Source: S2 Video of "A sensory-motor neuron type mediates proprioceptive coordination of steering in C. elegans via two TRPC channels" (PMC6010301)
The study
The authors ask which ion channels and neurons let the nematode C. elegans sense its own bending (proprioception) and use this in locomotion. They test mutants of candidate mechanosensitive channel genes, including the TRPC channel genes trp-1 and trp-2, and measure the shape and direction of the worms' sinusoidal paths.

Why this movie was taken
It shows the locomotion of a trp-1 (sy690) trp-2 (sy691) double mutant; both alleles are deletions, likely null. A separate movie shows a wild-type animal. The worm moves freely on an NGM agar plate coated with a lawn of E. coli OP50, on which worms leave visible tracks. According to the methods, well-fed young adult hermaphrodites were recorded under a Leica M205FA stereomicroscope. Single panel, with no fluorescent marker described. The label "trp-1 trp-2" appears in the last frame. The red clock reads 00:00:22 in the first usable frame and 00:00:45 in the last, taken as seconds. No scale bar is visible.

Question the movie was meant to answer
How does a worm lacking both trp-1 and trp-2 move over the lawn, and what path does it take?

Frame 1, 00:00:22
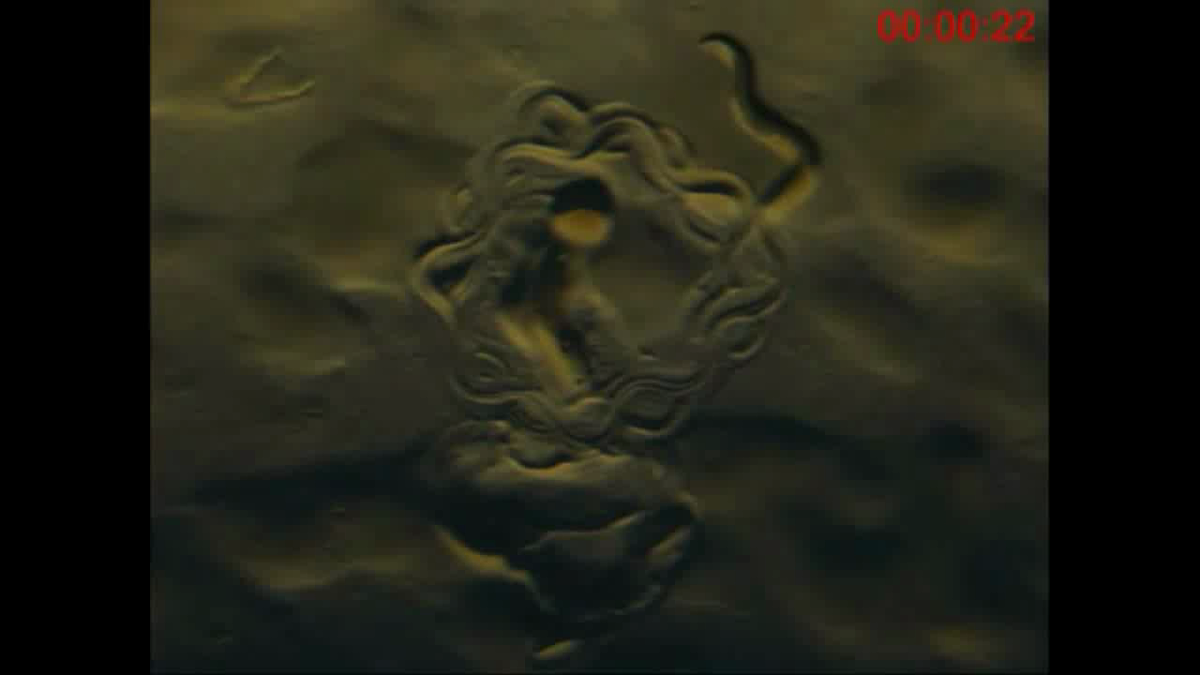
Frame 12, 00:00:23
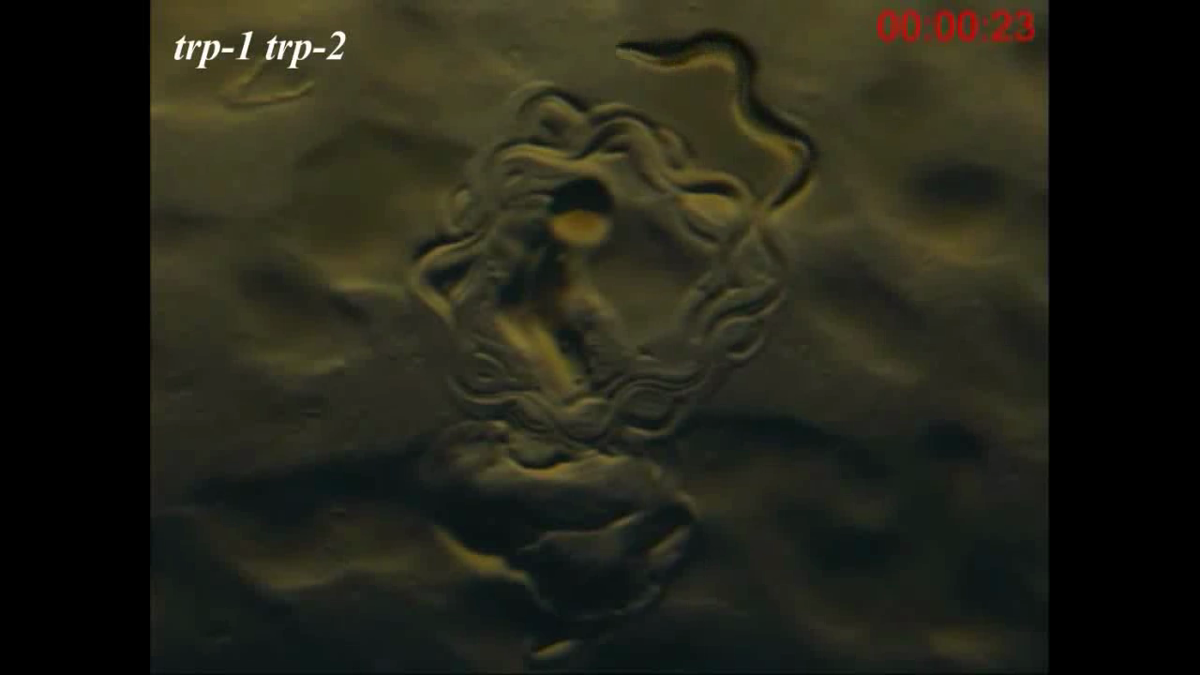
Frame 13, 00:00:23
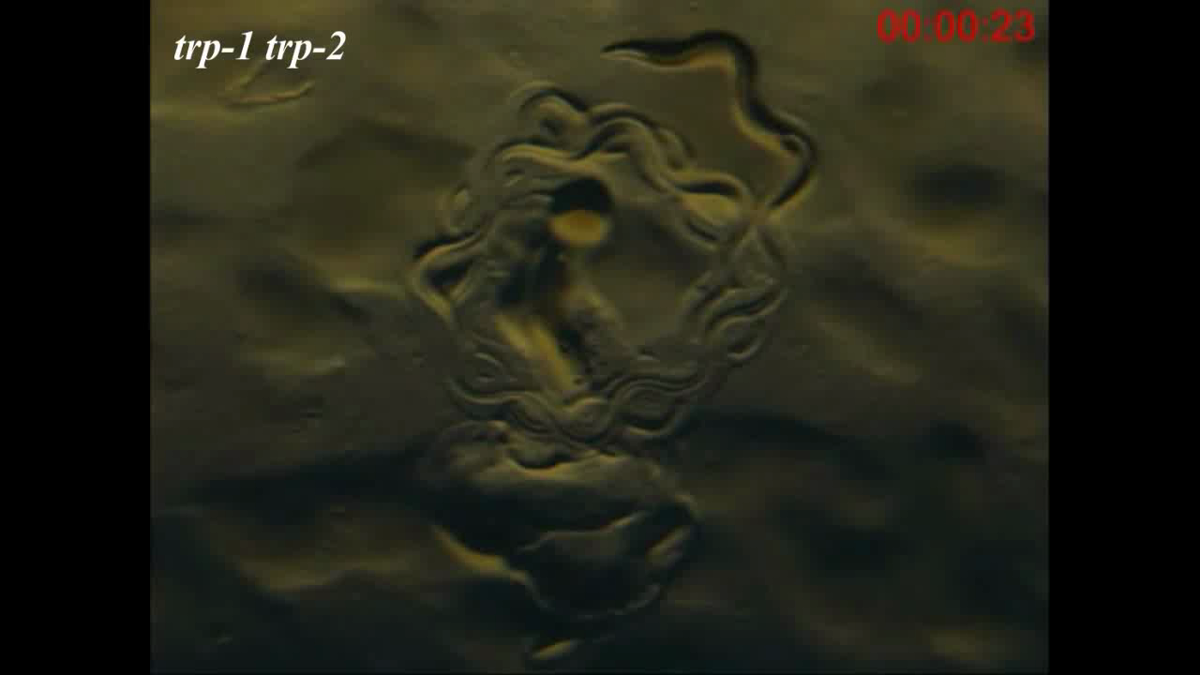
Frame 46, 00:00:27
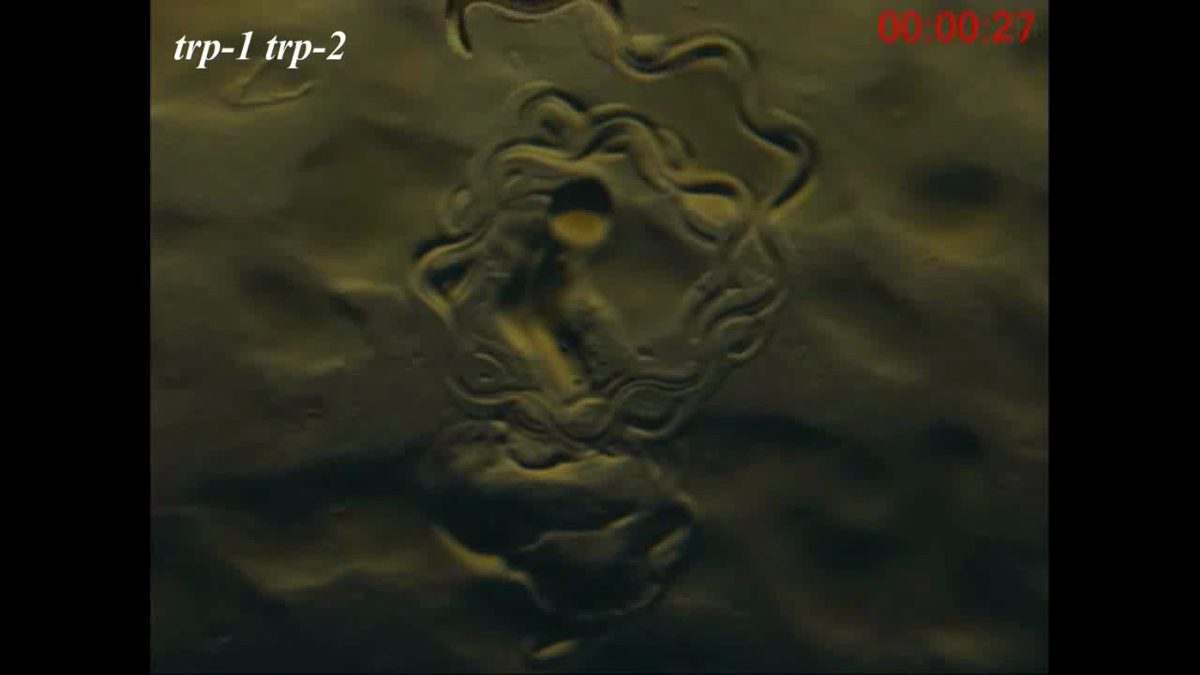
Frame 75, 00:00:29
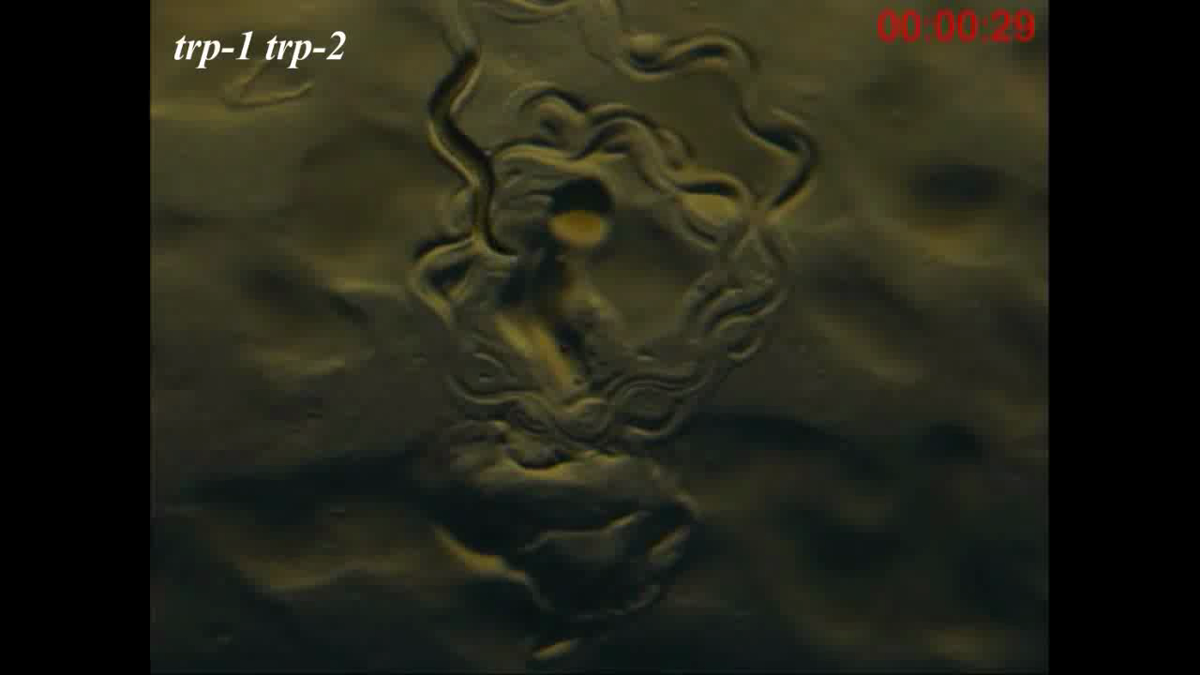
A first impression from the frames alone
Persistent one-direction looping from unequal alternating bends, with wave propagation intact. Seen: the mutant keeps turning the same way through about ten cycles, closes one loop in about 12 s and nearly completes a second, larger one. Each bend toward the loop's inside exceeds the outward bend after it. The body slides through bends that stay almost fixed on the lawn, so thrust and head-to-tail propagation work. Known: worms undulate and steer in the same dorsoventral plane, so a lasting left-over angle per cycle curves the path. Inference: TRP-1/TRP-2 may balance curvature feedback between the two sides. One animal cannot establish that, and the ventral side is not visible.

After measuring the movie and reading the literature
Mutant worm circles because one-side bends are weak
One worm lacking two suspected stretch channels keeps crawling with a regular wave, but its bends to one side are shallower than to the other, so it goes round in circles, which is the main result the source paper itself reports.

What could not be tested comes first: this is one mutant animal with one wild-type control, so the movies cannot establish cause, mechanism or frequency, and the ventral side is not visible.

Within that limit the observation is real. The mutant crawls with a regular travelling wave, its body sliding through grooves its head has made, yet its path always curves the same way. After registering out two stage shifts, I traced about twelve undulation cycles. The heading turned by about 640 degrees. Inside bends averaged 94-108 degrees and outward bends 52-65, leaving about 43 degrees per cycle; 21 of 22 neighbouring bend pairs summed inward, and one went slightly the other way. The drift was 44 and 46 degrees per cycle in the two halves. The first loop closed at about 13 s. The claim that the second loop is larger fails: it is unclosed and so far narrower.

The same script on the wild-type movie gave nearly equal bends to the two sides, 81-98 against 87-97 and 94-109 against 93-109 degrees, with a mild net drift. So in this pair of animals the mutant's inward bends look normal and its outward bends about 40% shallower.

Could old grooves guide the worm? I measured edge strength along its path before it arrived. Most of the scorable path was close to clear lawn, 1.4 and 1.7 against 1.1, rising to 6-7 after passage. The bottom stretch beside the pit was higher, 3.4, so relief may contribute there. The paper also shows circling without food.

The source paper reports this as its central behavioural result. It names 'ventral circling locomotion', cites this movie, and measures 31.9 degrees in the double mutant against 1.71 in wild type, twenty worms each, with normal single mutants. Many double mutants circle only mildly, so this animal is among the stronger ones.

It also supports the first reader's inference and makes it more specific. SMDD-directed expression rescues, as do two foreign stretch channels; killing SMDD makes worms circle ventrally and killing SMDV dorsally. SMDD activity shifts to ventral bends and dorsal head-muscle calcium falls while ventral does not. Shallow outward bends are what that predicts, by inference. Less tidy: SMDV-directed expression rescues in part, and the authors leave open an indirect role of the channels.

Verdict: a sound observation and a sensible inference, both already published with this movie. What is left is a small description of one animal. Searches gave no independent report.

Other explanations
1) Following old grooves or lawn relief. For: old ring and pit are present, and the bottom stretch of the loop near them has intermediate edge strength before the worm arrives (3.4). Against: the rest of the scorable path was near clear-lawn level before passage (1.4 and 1.7 against 1.1) and 6-7 after; the turn per cycle is equal in both halves; circling persists off food in the paper, about 24 deg. 0.04 as main cause. 2) Chance turning or dwelling of a healthy worm. Against: 21 of 22 pairs turn one way; n=20 in the paper. 0.03. 3) Stage motion or distorted view. Against: registration; tracks persist. 0.01. 4) Background mutation or muscle defect. Against: rescue by either cDNA, normal muscle structure, reversal angles not different, although their median sits a little above zero. 0.02. 5) Exaggerated inside bends. Against: they are within the wild-type range, but with one animal each this is weak.

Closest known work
Nearest: PMC6010301 (source, opened): same animal, phenotype, measure and explanation. Left as mine: the separate inward and outward averages for this one movie. PMC7704247 (opened at passages): SMDD axon defects in cwn-2 mutants; anatomy only in the passages read. PMC6325537 (opened at passages): RIA and SMD steer head bends by stimulus; transient, not a genetic bias. PMC7819614 (abstract opening only): steering model for thermotaxis. PMC7877767 (abstract opening only): dop-2 mutants circle on ethanol while dragging the posterior half, so propagation differs.

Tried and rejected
Automatic head tracking gave false maxima from moving text and stage residue, so the path was digitised by hand and tested with 4 px jitter and two smoothing levels. The first registration script failed on a library argument. 'Second loop larger' was checked and not supported. Groove following was measured: the fixed threshold was set too high by the label in the clear-lawn box (it caught only 58-62% of known grooves), so medians are used instead. Searches after the first found no second report of trp-1 trp-2 circling.

